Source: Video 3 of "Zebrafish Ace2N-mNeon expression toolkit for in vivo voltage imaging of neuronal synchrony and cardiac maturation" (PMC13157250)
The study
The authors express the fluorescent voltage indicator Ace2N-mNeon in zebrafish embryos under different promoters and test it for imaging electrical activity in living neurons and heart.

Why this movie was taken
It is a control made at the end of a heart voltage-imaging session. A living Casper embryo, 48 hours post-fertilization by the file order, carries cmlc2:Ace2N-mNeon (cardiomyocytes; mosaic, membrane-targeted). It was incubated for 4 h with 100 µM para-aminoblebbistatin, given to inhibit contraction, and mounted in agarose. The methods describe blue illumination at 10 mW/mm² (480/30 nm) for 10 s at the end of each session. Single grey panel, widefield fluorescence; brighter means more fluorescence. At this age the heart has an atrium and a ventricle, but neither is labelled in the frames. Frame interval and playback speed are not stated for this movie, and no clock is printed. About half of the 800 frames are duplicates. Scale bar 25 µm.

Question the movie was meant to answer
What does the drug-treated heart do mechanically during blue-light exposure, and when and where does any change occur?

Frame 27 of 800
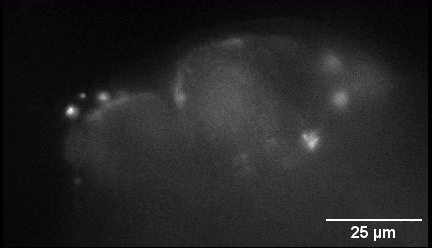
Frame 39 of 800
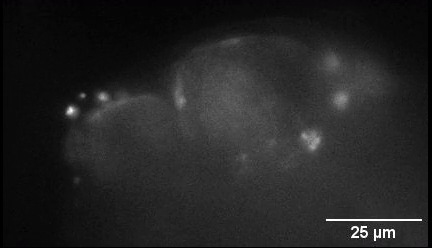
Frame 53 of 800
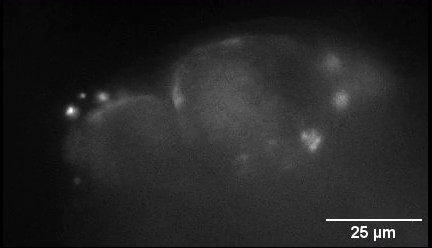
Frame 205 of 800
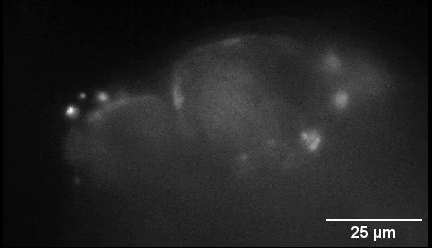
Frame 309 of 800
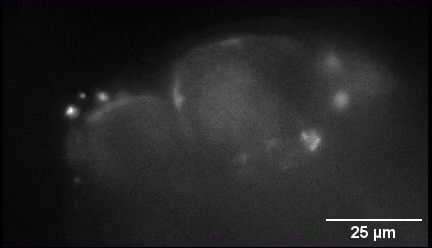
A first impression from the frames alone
The smaller dome's rim bulges in time with the remote far side, not with the adjacent notch wall. Seen and measured in earlier notes: the rim moves outward by about half a micrometre with the far-side cluster and falls back with it, while the notch wall between them peaks about three frames later and stays in longer. A mechanical tug through tissue should involve the nearer wall at least as early. Inference: pressure carried by blood fits better, with a slight squeeze at the far side displacing fluid into the smaller chamber. A shared motion of the whole heart in depth is an alternative. If pressure is the cause, even a strongly inhibited heart still moves fluid between chambers.

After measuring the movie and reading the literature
Atrial squeeze probably fills ventricle in restarted heart
In one drug-stopped fish heart that blue light has set beating again, the rim of the small chamber (the ventricle in the authors' own labels) bulges about half a micrometre on 15 of 15 measured beats while the atrium narrows, probably ordinary filling, though blood flow was not seen and a pull through the shared wall is not excluded.

Blood flow, pressure and depth motion could not be tested in this single-plane movie, so the cause stays inferred. What is seen is a regular heartbeat in one embryo, with the small dome's rim rising about half a micrometre on 15 of 15 measured beats while the large dome narrows on 15 of 15. A second edge measurement agrees and the scale bar does not move.

The reported timing needs correcting. Motion runs from the far right, through the large dome's roof and the rim, to the far-side cluster and last to the notch's rightward movement. The rim thus starts about three frames before the cluster. The notch has two motions: a late, sustained rightward one, peaking about nine frames after the rim in the lower notch, and an upward one that rises with the rim and falls slightly earlier. The adjacent wall therefore does move with the rim, and the first reader's argument against a tug fails.

Fig. 5d labels this heart, with the atrium at the right-hand spots and the ventricle under the left dome. Normal atrial systole filling the ventricle is the best account (about 65%). In Video 4, four ventricular wall regions move outward and three atrial regions inward on 17 of 17 beats. In Video 3 the support is weaker. The left ventricular edge moves out on 14 of 15 beats by only 0.19 px, while a spot beside the rim is drawn toward the atrium on 15 of 15. Upward notch motion alone accounts for 80% of the rim's variance, atrial narrowing alone for 58%, both together for 96%. Traction through the shared wall is thus a serious rival (about 27%), and both may act. A single rigid or affine motion is too small. That the rim's quick fall is ventricular contraction is suggested by its delay, similar to the voltage delay in Fig. 5d, but unproven.

The source presents the clip as contractions restored by blue light, so a strongly inhibited heart is not established. It measures no wall motion or filling. Atrial peristalsis pushing blood into the ventricle at these ages is published with flow measurement and modelling (PMC3751826), and ventricular filling in 4-D in PMC5679653. Drug washout is covered in PMC11118826. The bulge is real but most likely ordinary; only the long hold of the notch might merit a look beside undrugged hearts.

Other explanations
1. Mechanical traction through the shared notch as main cause: about 27%. For: notch upward motion coincides with the rim's rise and falls first, predicts 80% of rim variance, and the neighbouring spot is drawn toward the atrium on 15/15 beats. Against: adding atrial narrowing raises the fit from 80% to 96%; the left ventricular edge moves weakly away from the atrium on 14/15 beats; Video 4 expands on far walls too. These regressions are of correlated signals and do not prove cause. Filling and traction may both act. 
2. Whole-heart shift, rotation or depth motion as sole cause: about 5%. Rigid, similarity and affine fits to nine landmarks explain 20, 27 and 40% of their motion and leave 0.73-0.78 px rms of the rim's 0.96 px. The rigid prediction does correlate with the rim (0.87) but is about 3.5 times too small. Depth motion was not tested. 
3. Reversed chambers (atrium refilling as the ventricle contracts): about 2%, against the authors' labels. 
4. Indicator brightness or duplicate frames: under 1%. Rim gain sd 0.012 against a 2 px shift, edge method agrees, frames distinct.

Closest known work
Nearest: PMC3751826 (opened, passages): zebrafish 20-120 hpf; peristaltic atrial motion from inflow to AV canal, atrial contraction sending blood into the ventricle, ventricular contraction following. Same event and age; differs in being undrugged, with measured and modelled flow. Left as new: only the sub-micrometre timing in one heart after blue-light release. 
PMC5679653 (opened, passages): 4-D light-sheet ventricular filling and ejection; weak-atrium mutant, lacking atrial contraction, has reduced flow. No myosin inhibitor. 
PMC11118826 (opened, passages): para-aminoblebbistatin in 3 dpf larvae, area change during drug and washout. Same drug; washout rather than blue light, no inter-chamber wall timing in passages read. 
PMC2291041 (opened, passages): ventricular wall-motion traces by edge detection at 2-5 days. Same readout; no atrial timing in passages read.

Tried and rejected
Rigid, similarity and affine whole-heart motion as the full account: too small. Chamber-interior brightness as a filling readout: about 1% changes, confounded by motion, defocus and voltage. Late notch as an argument against traction: rejected after separating components. Uniform ventricular expansion in Video 3: not supported; regions disagree. A blank left region as a noise floor for edge tracking: unusable, no texture (sd 1.64 px). Video 1 as a zero-motion control: weak, since faint beat-period motion or signal remains (0.08-0.46 px, unknown scale). Video 2: blurred, dominated by one large transient. Literature searches returned no paper on wall timing after blue-light release; the search is limited.

